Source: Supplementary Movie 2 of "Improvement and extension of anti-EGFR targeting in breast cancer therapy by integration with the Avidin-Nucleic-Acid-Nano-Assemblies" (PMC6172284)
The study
The authors build ANANAS, soft particles about 120 nm across made of avidin condensed on nucleic acid, attach the anti-EGFR antibody cetuximab (about 10 per particle) and a dye or drug, and compare them with directly labelled antibody on cultured human breast cancer cells.

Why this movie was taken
It is one of a set of live recordings following particles after a brief exposure. The cells are MCF-7, a luminal-type line with lower EGFR levels than MDA-MB-231, the other line used. Single panel, 60x, on a flow-chamber slide: phase contrast in grey, nuclei in blue (Hoechst 33342), Atto488 on the cetuximab-bearing particles in green. Particles (15 µg/mL) are flowed over the cells at about 2-8 min, at 37 °C; particle-free medium then flows gently to remove unbound material. One frame every 2 min; printed clock 0 to 58 min. Scale bar 20 µm.

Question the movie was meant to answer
Do the particles associate with these cells, and if so, where is the green signal over the hour and does its distribution change?

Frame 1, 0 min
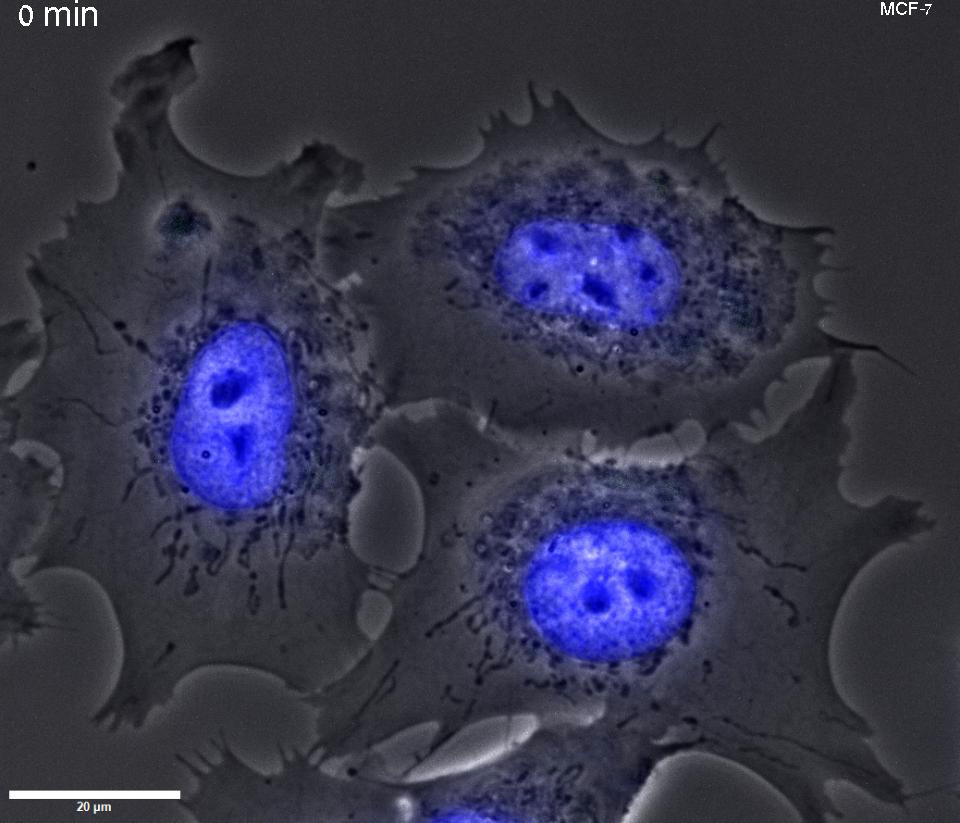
These MCF-7 cells are at baseline, attached and in interphase, before any particles have been flowed in. Three spread neighbours touch across thin bridges of cytoplasm, leaving open gaps between them, and their concave edges end in spikes that are probably adhesion points or retraction fibres. Their Hoechst-stained nuclei are smooth and intact, with nucleoli as DNA-poor holes. Around each nucleus the cytoplasm is crowded with granules and vesicles, and phase-dark threads, most likely mitochondria, reach into the thin, organelle-poor periphery.

EGFR normally sits in the plasma membrane; ligand binding activates it and drives its endocytosis, and endosomes then recycle it or send it to lysosomes. Cetuximab blocks the ligand site. About ten copies on one 120 nm particle could grip several receptors at once, strengthening binding and perhaps clustering receptors enough to promote uptake. MCF-7's low EGFR makes this a demanding test: the particles may bind sparsely, stay on the surface, or enter and gather near the nucleus.

No discrete Atto488 spots are visible on the membranes or in the gaps. The faint haze in the organelle-rich cytoplasm beside the nuclei precedes exposure, so it is probably autofluorescence and sets the background against which later signal must be judged.

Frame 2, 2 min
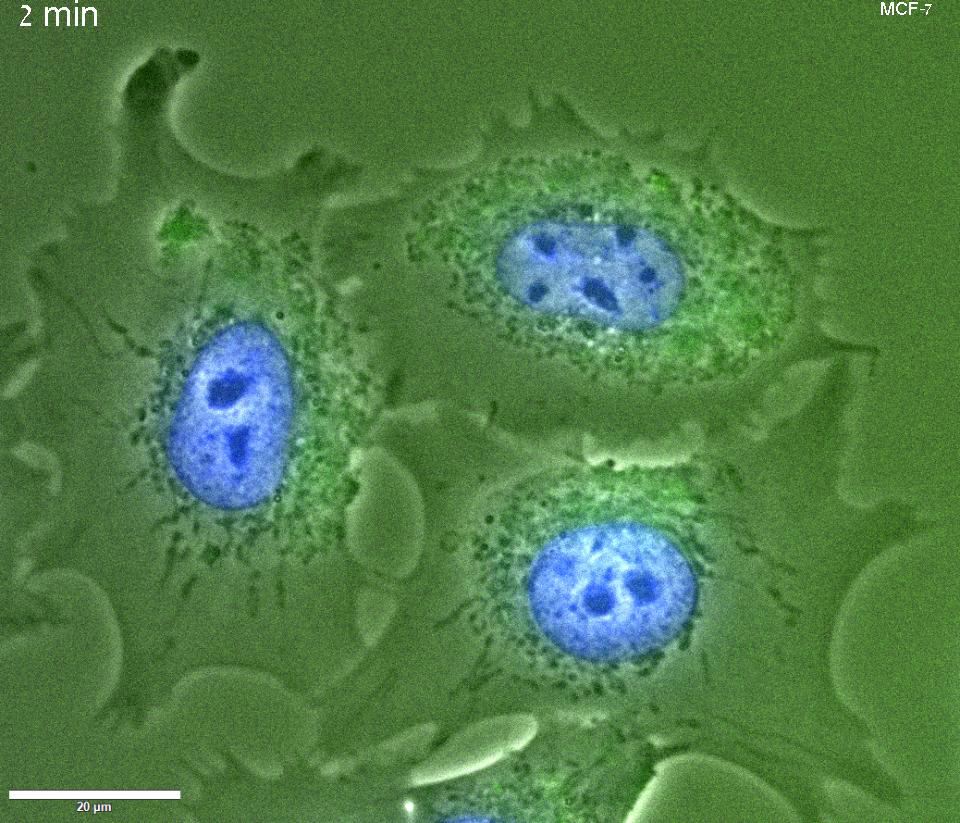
The cells have probably just met the first particles, but nothing here shows that they have bound or taken any up. Green signal has risen everywhere, including the cell-free gaps and over the nuclei, as unbound particles suspended in the medium would produce; a brighter, noisier display could do the same, and the timing alone cannot separate the two.

The stronger green in the granular cytoplasm beside each nucleus, and in the compact body near the left cell's upper end, lies where the faint haze sat before exposure. Two minutes is very short for EGFR-bound particles to be endocytosed and carried that deep, so this is more likely the same autofluorescence, perhaps from flavins or lysosomal pigment, made more visible. The cell edges, where surface EGFR would first capture particles, carry no distinct Atto488 spots.

Meanwhile, the left cell's protrusion has drawn its ragged, flat tip into a compact, phase-dark knob, probably local retraction, perhaps triggered by flow. The nuclei remain intact.

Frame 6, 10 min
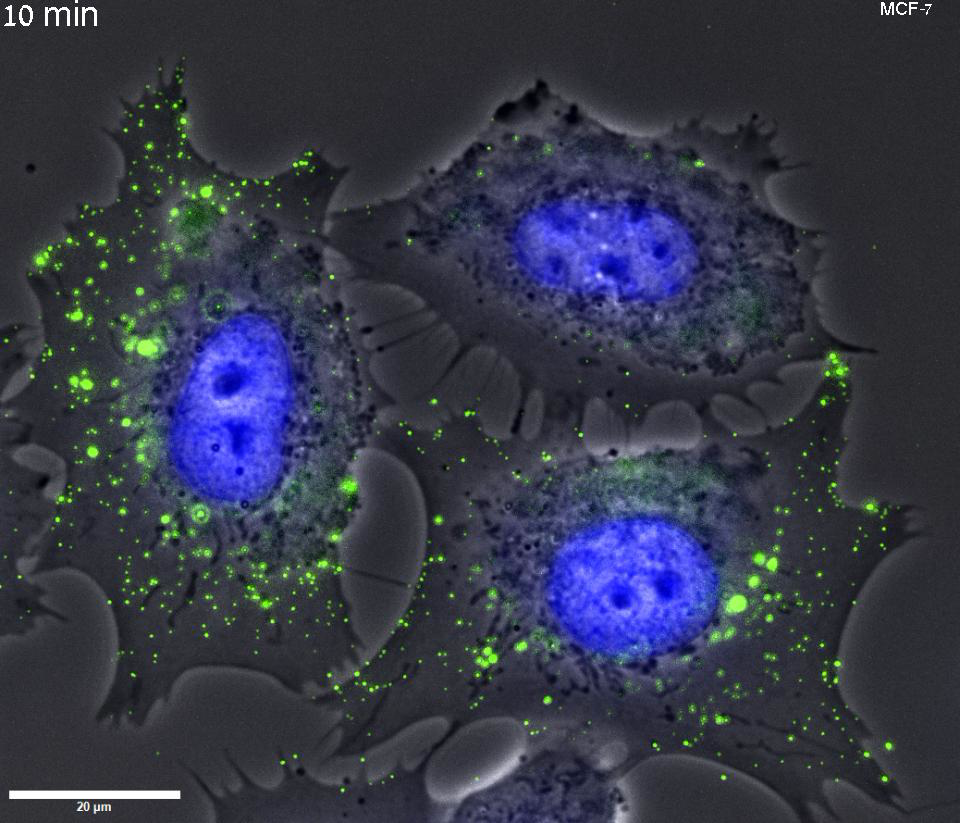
The MCF-7 cells have captured particles during the exposure. From 4 to 8 min Atto488 fills the medium so completely that the signal saturates and hides binding; by 10 min that flood is gone, leaving about 210 spots on the left cell and 130 on the lower one, while cell-free gaps are nearly bare. This argues for attachment to the cells over general sticking to the slide. In the paper's companion recording, untargeted particles leave only a few spots on MCF-7 cells after a longer exposure, so cetuximab is probably what holds them, most likely by multivalent EGFR binding. The upper cell carries only about 14 spots, perhaps because it displays less EGFR or was less exposed.

Many spots lie over thin periphery and along edges, as expected for surface capture. Larger ones beside the nuclei could be clustered particles, early endosomes or aggregates that landed there; ringed spots are probably out of focus, perhaps on the upper membrane. Uptake is therefore unproven.

The perinuclear haze persists in its earlier places, supporting autofluorescence. Meanwhile, the left cell's knob has re-spread into a spiked tip, and the upper cell's nucleus has moved almost 3 µm away from the lower cell as junctional gaps open, spanned by fine strands, probably retraction fibres.

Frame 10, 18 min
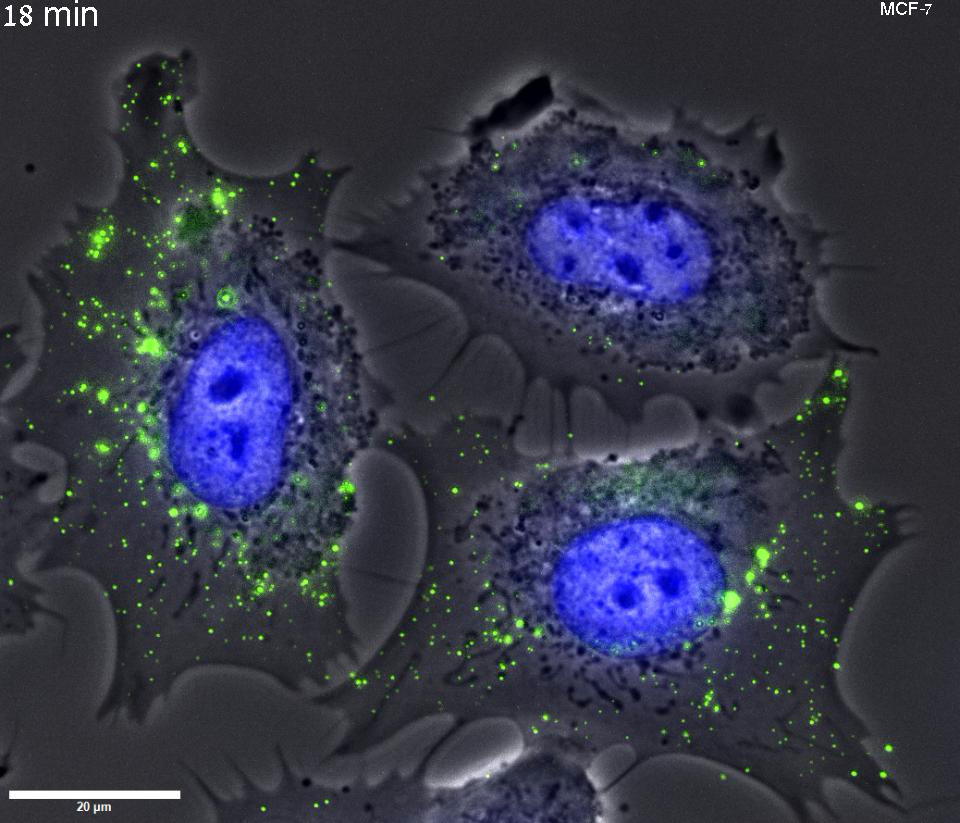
The MCF-7 cells are probably starting to gather their bound particles. In the left cell, spots more than 10 µm from the nucleus fall from about 115 to 75, and the lower cell's outer spots thin less. The large spots by the left and lower nuclei were already there at 10 min, so not all perinuclear signal reflects new transport.

The inward shift is stepwise. The left cell's brightest edge cluster creeps about 2 µm between 10 and 16 min; at 18 min the main cluster lies roughly 5 µm deeper, by a fast move or by other spots gathering there. Actin retrograde flow dragging particle-bound EGFR could do this: in HeLa cells it carries surface-bound virus at about 2 µm/min (PMC2518865). Endosomes moving stop-and-go along microtubules could too, so uptake remains unproven. Detachment or focus drift may also account for some lost edge spots.

The upper cell gains few spots, as expected once free particles are washed away. Phase-dark folds appear and vanish at different places on its margin, probably membrane ruffles. The left cell's tip has thickened and rounded again, which suggests recurrent edge activity and weakens my idea of a flow-triggered retraction.

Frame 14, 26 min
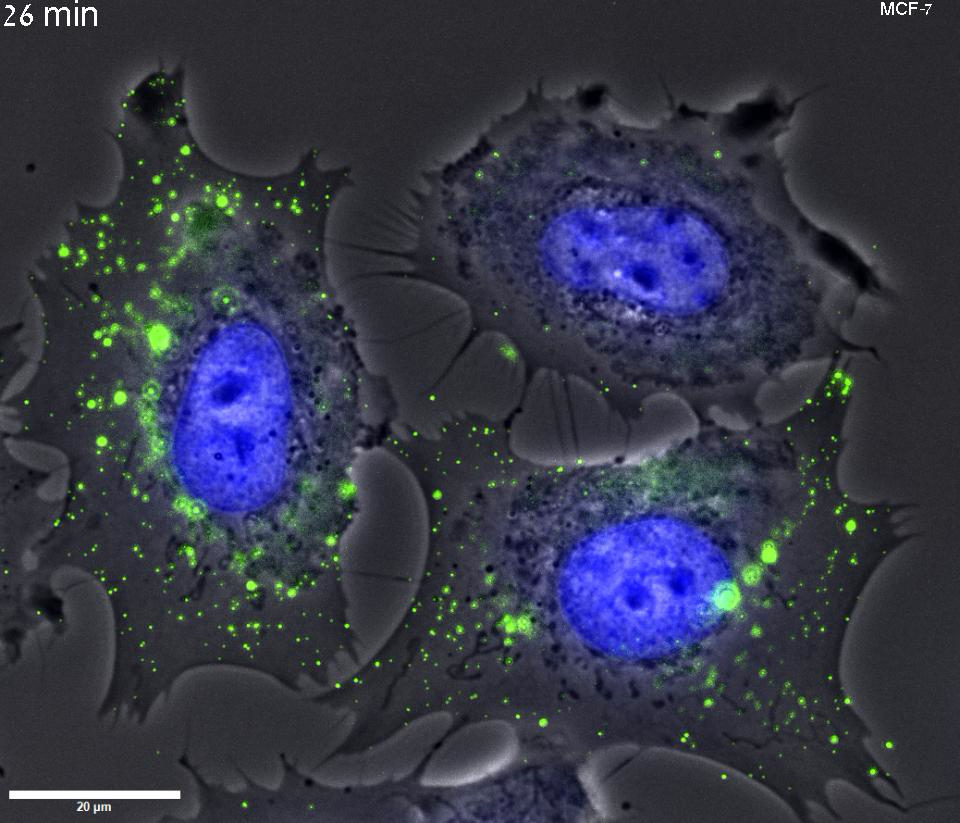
The MCF-7 cells keep redistributing their particles, but not in one steady inward sweep. The left cell's peripheral cluster has broken up, and spots are again scattered close to its free edge. This corrects my gathering idea: retrograde flow alone should not return particles outward. Endosomes moving both ways along microtubules, or surface particles carried by local membrane movements, would fit better, but frames 2 min apart cannot follow individual spots.

The largest Atto488 accumulations stay beside the left and lower nuclei, as retention in endosomes or of surface aggregates would predict. Their apparent growth comes and goes with focus, so it does not show fusion or further uptake.

Still sparsely labelled, the upper cell is pushing a thin lamella outward on the side away from the left cell, with phase-dark folds, probably actin-driven ruffles, at its margin. Its nucleus follows by about 2 µm and retraction fibres remain behind, suggesting early migration; scant particle capture therefore does not mean an inactive membrane.

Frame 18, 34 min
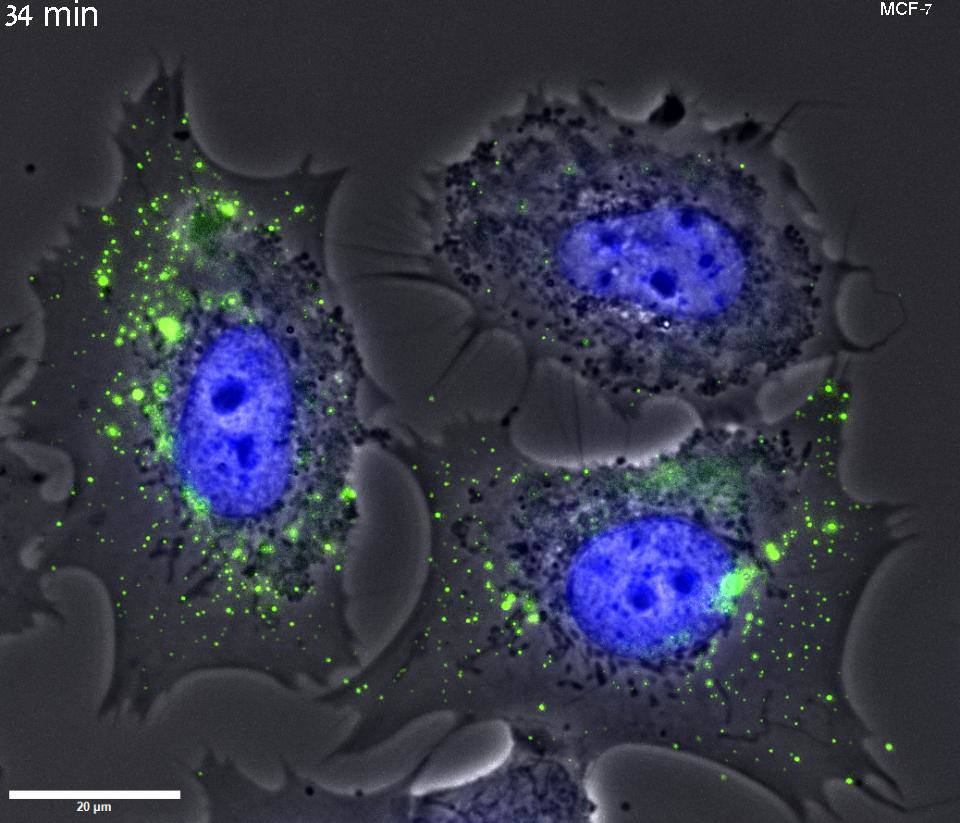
The left MCF-7 cell is moving much of its edge-bound cargo inward again. The Atto488 cluster that lay near its free edge now sits about 4-5 µm deeper, having made most of the shift by 30 min before slowing, while the cell margin stays almost still. Its fastest step, about 3.4 µm in 2 min, is within the speed of actin retrograde flow measured in other cells (1-5 µm/min, PMC2518865), so surface transport fits; an endosome that makes short dynein runs and then stalls would give the same net shift. Small spots persist in the thin periphery, so the cell has not cleared its outer zone.

In the lower cell, the chain of large signals beside the nucleus has partly closed up into an irregular mass. Crowding of endosomes or particle aggregates could explain this; fusion is unproven, and overlap with the Hoechst edge does not establish nuclear entry.

The upper cell's nucleus advances roughly another 2 µm, but its outer lamella has partly withdrawn, leaving a thin looped strand. That weakens my case for sustained migration. It remains sparsely labelled, in keeping with little particle supply after washout.

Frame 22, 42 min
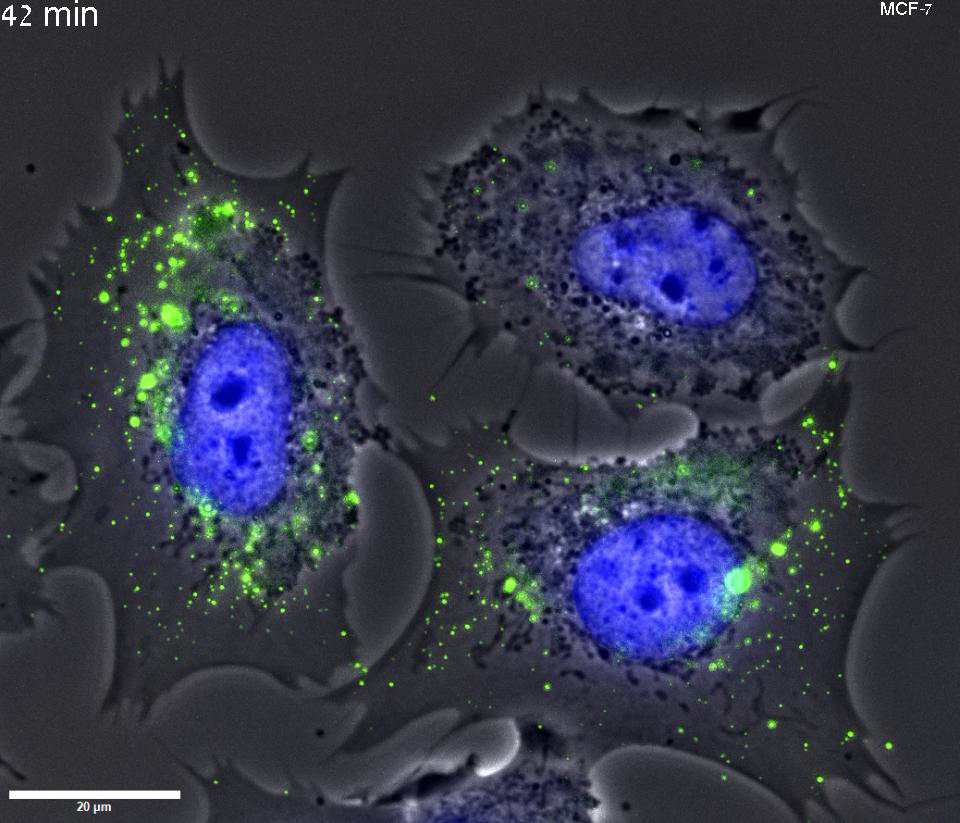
The left MCF-7 cell is still drawing particles into fewer, coarser perinuclear clusters, while the lower cell mostly rearranges its own. In the left cell, resolved spots fall from about 170 to 150 and the signal's median distance from the nucleus from about 6.2 to 5.4 µm; several large Atto488 signals end nearer the nucleus, and spots beneath it gather into coarser clumps as that side's thin periphery becomes sparser. Dynein-driven endosomes meeting and perhaps fusing would produce this, but surface clustering and focus drift remain possible.

The lower cell keeps about 115 spots with little net inward change. Beside its nucleus, the irregular mass rounds up, and a neighbouring two-lobed signal stays resolved until 40 min, then appears as one. The nucleus has shifted almost 1 µm toward the mass, explaining their greater overlap without nuclear entry. In that cell's slender corner, one spot moves outward to the tip while others gather farther inward, which one-way retrograde flow does not explain.

The upper cell's nucleus creeps forward another 1-1.5 µm. Its looped strand opens and folds reappear along its outer margin, probably through continued ruffling, yet it remains sparsely labelled.

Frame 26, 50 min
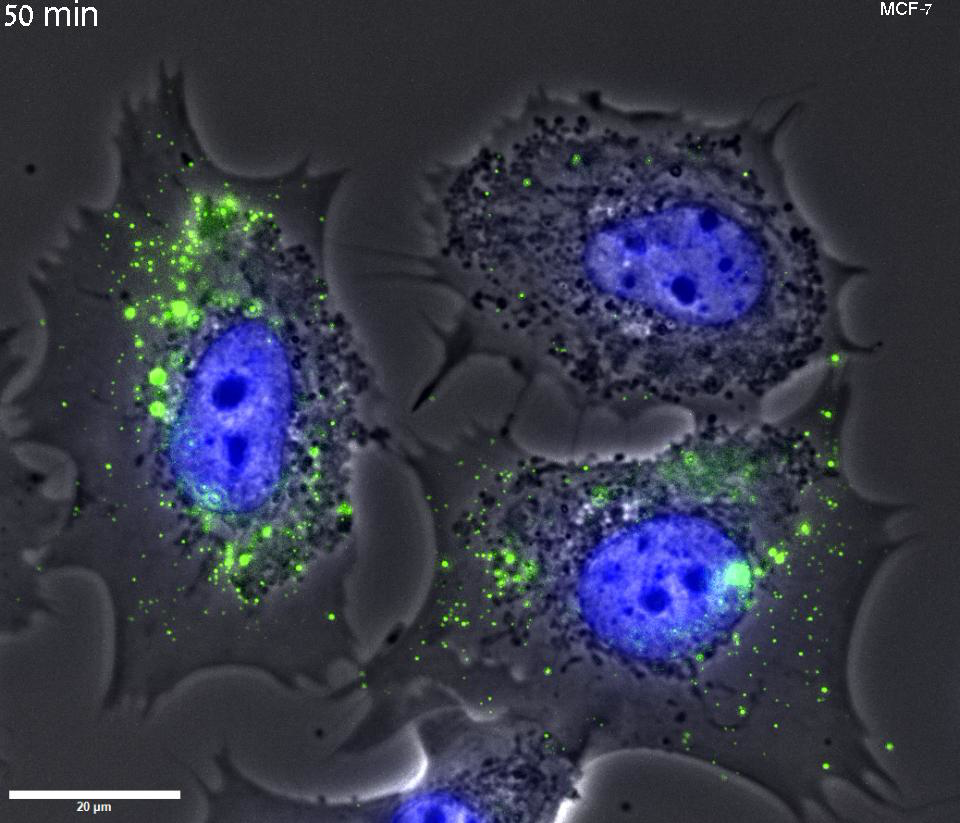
The left MCF-7 cell keeps drawing particles toward its nucleus. Large Atto488 signals on its outer side move about 1-3 µm inward while the margin hardly moves, and its thin tip and lower periphery become sparser. This fits dynein-driven endosomes, though surface transport remains possible; bleaching or a focus shift could remove some of the faint peripheral spots. Other spots crowd around and over the compact, phase-dark body near the cell's upper end; if that body is lysosome-rich, endosomal cargo might collect there, but that is a guess.

In the lower cell, a cluster on the side facing the left cell tightens by 46 min, then loosens into several resolved spots by 50 min. That weakens fusion as an explanation for such coarse signals: separate carriers can crowd and disperse, although focus could alter how well they resolve. The mass at the nuclear edge persists, still overlapping the nucleus in projection.

A fourth cell, below the lower one, is moving or spreading inward: its margin starts to fold by 44 min, probably ruffling, and its nucleus, whose edge was last in view during the first minutes, returns behind it. The upper cell thickens a pointed rear process by 50 min as its nucleus advances about 1 µm, and still carries few particles.

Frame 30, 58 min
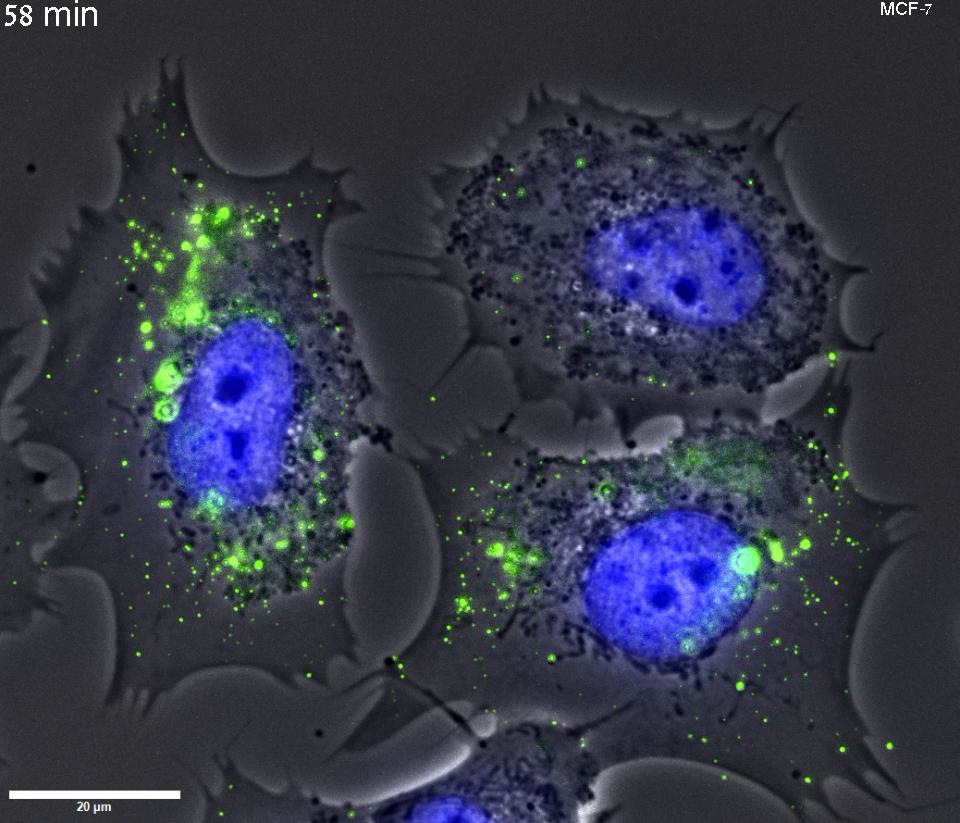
The left and lower MCF-7 cells end the hour still holding their particles, mostly in coarse perinuclear clusters. In the left cell, large Atto488 signals shift another 1-3 µm inward, some lining up in a strand that runs toward the nucleus, as dynein-driven endosomes on microtubules might, and more signal collects over the compact body at the cell's upper end. Overall, though, the cell's signal stays about 5 µm from the nucleus, so net gathering has levelled off. Rings around several large signals reflect defocus, so their larger size is not evidence of growth. In the lower cell, the cluster that had loosened gathers again from 54 min, supporting reversible crowding. The mass at its nuclear edge shifts about 1.4 µm, partly along the nuclear rim, while the nucleus moves about 0.7 µm.

The fourth cell's margin smooths, then withdraws, leaving dark fibres, and its nucleus slips partly back out of view, so my inward movement did not last. The upper cell throws up a brief phase-dark fold at 54 min, probably a ruffle, and its rear process thins while its nucleus stalls.

Binding and inward redistribution are well supported, but unevenly between cells; internalization is likely yet unproven without a membrane or endosome marker.

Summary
Cetuximab on each particle can grip several EGFRs at once, so brief exposure can leave particles held on cells; endocytosis and motor-driven transport could then carry them inward. At 0 min the MCF-7 cells carried no Atto488 spots, only a perinuclear haze, probably autofluorescence. From 4 to 8 min particles flooded the medium and hid the cells' own signal. By 10 min about 210 spots studded the left cell and 130 the lower, while cell-free gaps were nearly bare and the upper cell took about 14. Outer spots thinned to 18 min, partly returned by 22-26 min, then declined again. In the left cell the signal's median distance from the nucleus halved, from about 10 to 5 µm, levelling off after about 50 min while its margin hardly moved. In the lower cell the net inward shift was smaller, from about 8 to 6 µm, and clusters tightened, loosened and gathered again. Two-way, stepwise movement argues against steady retrograde flow alone and is compatible with endosomes on microtubules, but the inward steps are also within the speed of surface retrograde flow in other cells (PMC2518865). Throughout, nuclei stayed intact. The upper cell ruffled and crept forward, so its sparse labelling did not reflect an inactive membrane.

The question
Partly. The particles associate with these cells: comparing 0 and 10 min shows new spots largely confined to cells and persisting to 58 min under washing flow, though unevenly between cells. The paper's companion recording of untargeted particles shows only a few spots on MCF-7 cells after a longer exposure, so the association depends on cetuximab. The distribution changes: at 10 min spots are scattered over edges and thin periphery, alongside some perinuclear ones; by 42 and 58 min coarse perinuclear clusters dominate in the left and lower cells, with small peripheral spots remaining. Total signal on these cells does not rise after washout, as expected if particles already bound are being moved. The movie does not settle whether particles are internalized, because widefield projection cannot separate upper membrane from endosomes, or signal over a nucleus from signal inside it. Blocking EGFR with free cetuximab would still be needed to prove that the receptor itself does the capturing.

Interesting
1. The upper cell captures far fewer particles than its neighbours. It may display less EGFR, or have been less exposed to flow. The difference is certain, its cause is not. Staining surface EGFR in the same cells afterwards, and reversing the flow, would separate these.

2. Phase-dark round granules become more conspicuous in the upper cell from about 40 min, although it carries few particles, so particle load is unlikely to explain them. In the left cell they are already prominent by 12-18 min and do not increase later. MCF-7 cells in the untargeted recording change little over a similar hour, so light stress from Hoechst excitation is not a sufficient explanation. They could be fragmented mitochondria, lipid droplets or lysosomes. I am moderately sure of the change in the upper cell, though focus clearly contributes. Organelle dyes, with low-light controls, would test this.

3. A few spots, at the lower cell's far corner and in the gap beside it, stay within about 0.3 µm from 10 to 58 min. They are probably stuck to the slide or matrix, and argue against stage drift as the cause of inward movement. I am sure they are stationary, less sure why. TIRF imaging and a surface-signal quencher would help.

